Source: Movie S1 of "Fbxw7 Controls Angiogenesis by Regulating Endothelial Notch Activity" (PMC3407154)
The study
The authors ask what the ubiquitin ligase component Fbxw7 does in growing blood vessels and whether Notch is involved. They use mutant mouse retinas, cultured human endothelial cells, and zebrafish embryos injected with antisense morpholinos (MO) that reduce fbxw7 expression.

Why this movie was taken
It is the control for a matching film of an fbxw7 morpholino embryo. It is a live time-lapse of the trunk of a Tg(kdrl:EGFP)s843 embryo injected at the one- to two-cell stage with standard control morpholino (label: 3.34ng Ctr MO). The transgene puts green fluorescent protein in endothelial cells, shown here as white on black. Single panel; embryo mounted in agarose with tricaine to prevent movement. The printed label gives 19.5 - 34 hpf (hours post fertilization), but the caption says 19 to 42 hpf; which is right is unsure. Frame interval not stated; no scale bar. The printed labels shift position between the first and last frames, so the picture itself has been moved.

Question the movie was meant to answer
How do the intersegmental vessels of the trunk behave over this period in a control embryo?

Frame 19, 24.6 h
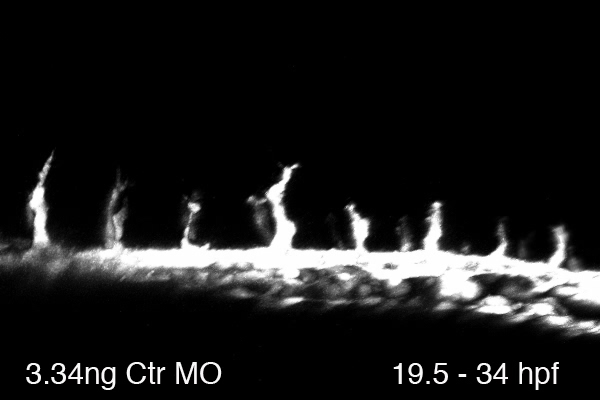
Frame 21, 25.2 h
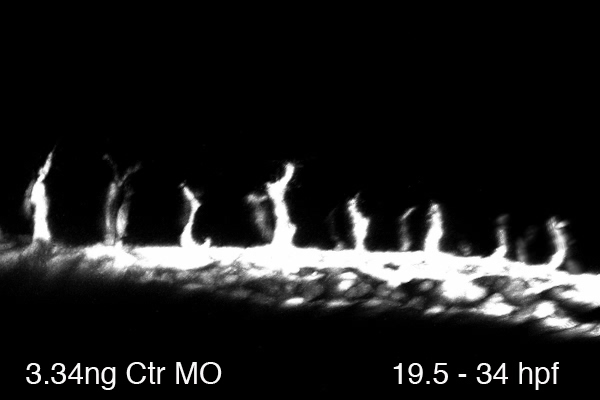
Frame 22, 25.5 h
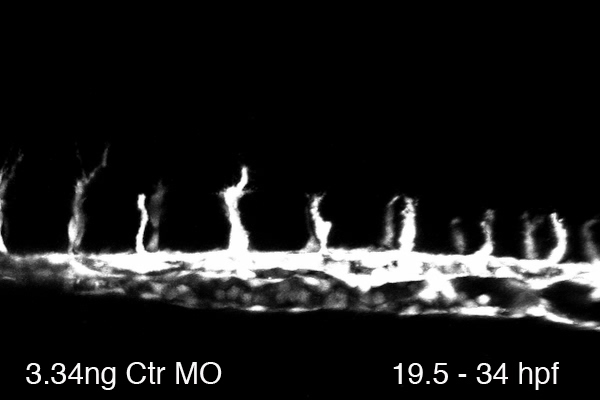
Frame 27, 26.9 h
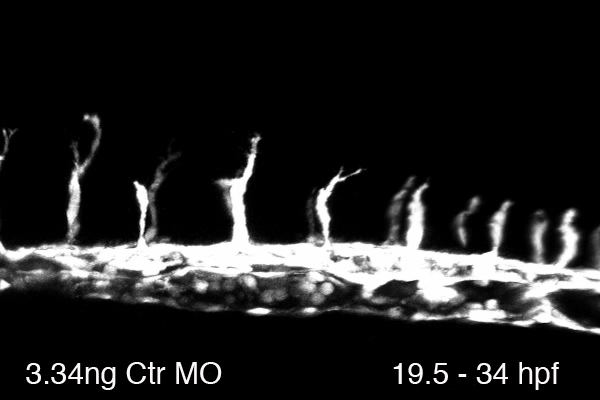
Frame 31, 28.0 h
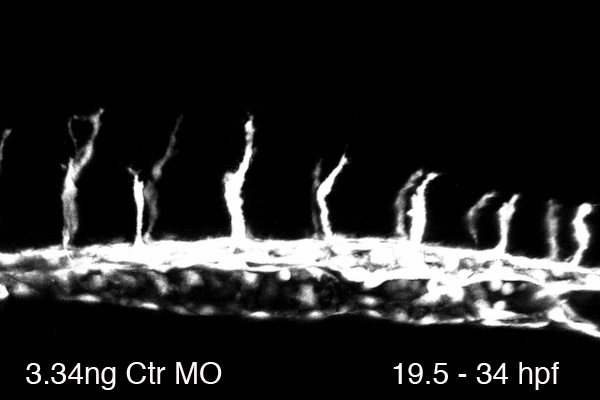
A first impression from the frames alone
A shared mid-height checkpoint with very different waiting times. Seen: several vessels pause at roughly the same level above the aorta. The brightest waits about an hour and then kinks. Its companion stays at kink level with a headward spur for several hours. The short sprout stays near this level until about 32 h, and the companion of the next vessel tailward also remains near it for hours. Known: zebrafish sprouts change direction near the horizontal myoseptum, where the tip cell often divides. Inference: stalls that the notes treat one by one may be one gate, with release time set by division, cell supply or guidance state. This would also give a sharper readout than length for the fbxw7 comparison, because short sprouts might be vessels never released.

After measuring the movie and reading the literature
Zebrafish trunk vessels pause midway, unevenly
In one control zebrafish embryo, 6 of 7 measured trunk vessels slowed for about 1.4 to 3.4 hours in a broad middle zone of their path, but at different heights and no longer than irregular growth alone could give, so a single shared gate is not shown.

Intersegmental vessels climb from the aorta to the dorsal roof of the zebrafish trunk. The first reader proposed one mid-height gate with very different waiting times.

The decisive tests come first. The gate needs pauses longer than chance, one shared level, and speeding up after release. In 7 control vessels total slow time matched a null made by shuffling each vessel's own steps (18.2 against 17.6 h, p=0.41), and no vessel's longest pause stood out. Time spent did not peak significantly at one level (p=0.07-0.18), though tight planted gates were recovered in 88-100% of simulations. Only 2 of 5 vessels measurable throughout were slower at 58-78 px than both below and above. The test of release by division cannot be run: there are no nuclei, no myoseptum marker and one embryo per condition.

What is seen is a looser pattern. After tilt and drift correction, 6 of 7 vessels have a slow segment of 1.4-3.4 h, all at 49-85 px on a path of about 130-145 px. Their heights are less spread than chance (SD 11.5 against 21.4 px, p=0.013, post hoc). The short sprout waits near 59 px and then 3.4 h near 83 px, released near 32 h. Three of 7 vessels pause at two heights. One, the short sprout's companion, passes without a visible pause by eye. The brightest vessel's companion cannot be said to wait for hours: it is hidden behind a saturated vessel, and a strand best read as its upper part emerges by frames 34-36. Two brief pauses vanished when reframed frames were masked.

The fbxw7 film has an occupancy peak at 58-78 px (p=0.005), but 0 of 5 vessels show slow-then-fast passage. All 7 end at 78 px or more and 4 of 7 at 88-101 px. They creep on slowly, so 'never released' does not fit.

I read this as ordinary irregular growth with a broad slow zone, presumably around the myoseptum (about 65%). That identity and any cause are inferred. The paper itself reports morphant stalling at the myoseptum (Fig 5), without control pauses. PMC4325377 and PMC8412281 already describe tip cells reaching the myoseptum, dividing and moving on; UXT-deficient cells began dividing without passing. Only the pause heights and durations in this one control embryo are left as new.

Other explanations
1. No special level: chance runs of slow steps in irregular advance (about 20%). For: pause time and longest pauses match the shuffled null. Against: pause heights are narrower than the null (p=0.013, post hoc). The shuffle keeps the slow steps themselves, so it tests their grouping and not their cause.
2. One tight shared gate with variable release (about 10%). For: several pauses at 71-85 px; morphant occupancy peak at 58-78 px. Against: p=0.07-0.18 in control; two pause heights in 3 of 7 vessels; local minimum in 2 of 5; an unpaused vessel by eye. In morphants 0 of 5 vessels show slow-then-fast passage; most simply decelerate. A loose gate (SD about 12 px) is not excluded (power 53-78%).
3. Projection, refocusing or threshold artefact (about 5% for all; likely for the brightest vessel's companion and for two masked pauses). Against as a general account: the short sprout and the dim tailward companion are clear in montages.
4. Release by tip-cell division: untested here. PMC4325377 reports UXT-deficient tip cells that began dividing yet did not pass the myoseptum, so division alone may not suffice.

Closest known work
Nearest: PMC4325377 (UXT, opened): kdrl:EGFP time-lapse over 19-30 hpf; control tip cells migrate to the horizontal myoseptum, divide, then go dorsally; UXT-deficient cells, with raised Notch signalling, do not pass it. Left as new here: only per-vessel pause heights and durations in one control embryo, not a new mechanism.
PMC8412281 (sema3fb, opened): lead cell typically divides at the myoseptum and one daughter moves on; mutants stall. Differs: sprout length over time, no pause heights in passages read.
PMC6374405 (tmem33, opened): morphant segmental arteries stall at the myoseptum and complete dorsal migration by 48 hpf. Differs: knockdown.
PMC11841990 (opened): truncated vessels classed by crossing the myoseptum; later stage.
PMC3407154: source; morphant stall.
PMC4720519, PMC3471071, PMC6451255, PMC3382224, PMC11855996 opened; the passages found held nothing closer.

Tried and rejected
Headward spur of the brightest vessel's companion as a stalled tip: rejected. First tip tracks failed where vessels lean or break; windows redone, failures masked; the short sprout's companion track stayed contaminated and was dropped. Automatic kink fits were unstable for several vessels, so pause-to-kink distance was not computed. Speed by clock time dips near 25 and 28 hpf, confounded with height. The morphant p=0.005 was first read as a gate; zone speeds show deceleration without recovery, which also gives a peak. Cannot be run: myoseptum marker, nuclear division timing, more embryos.

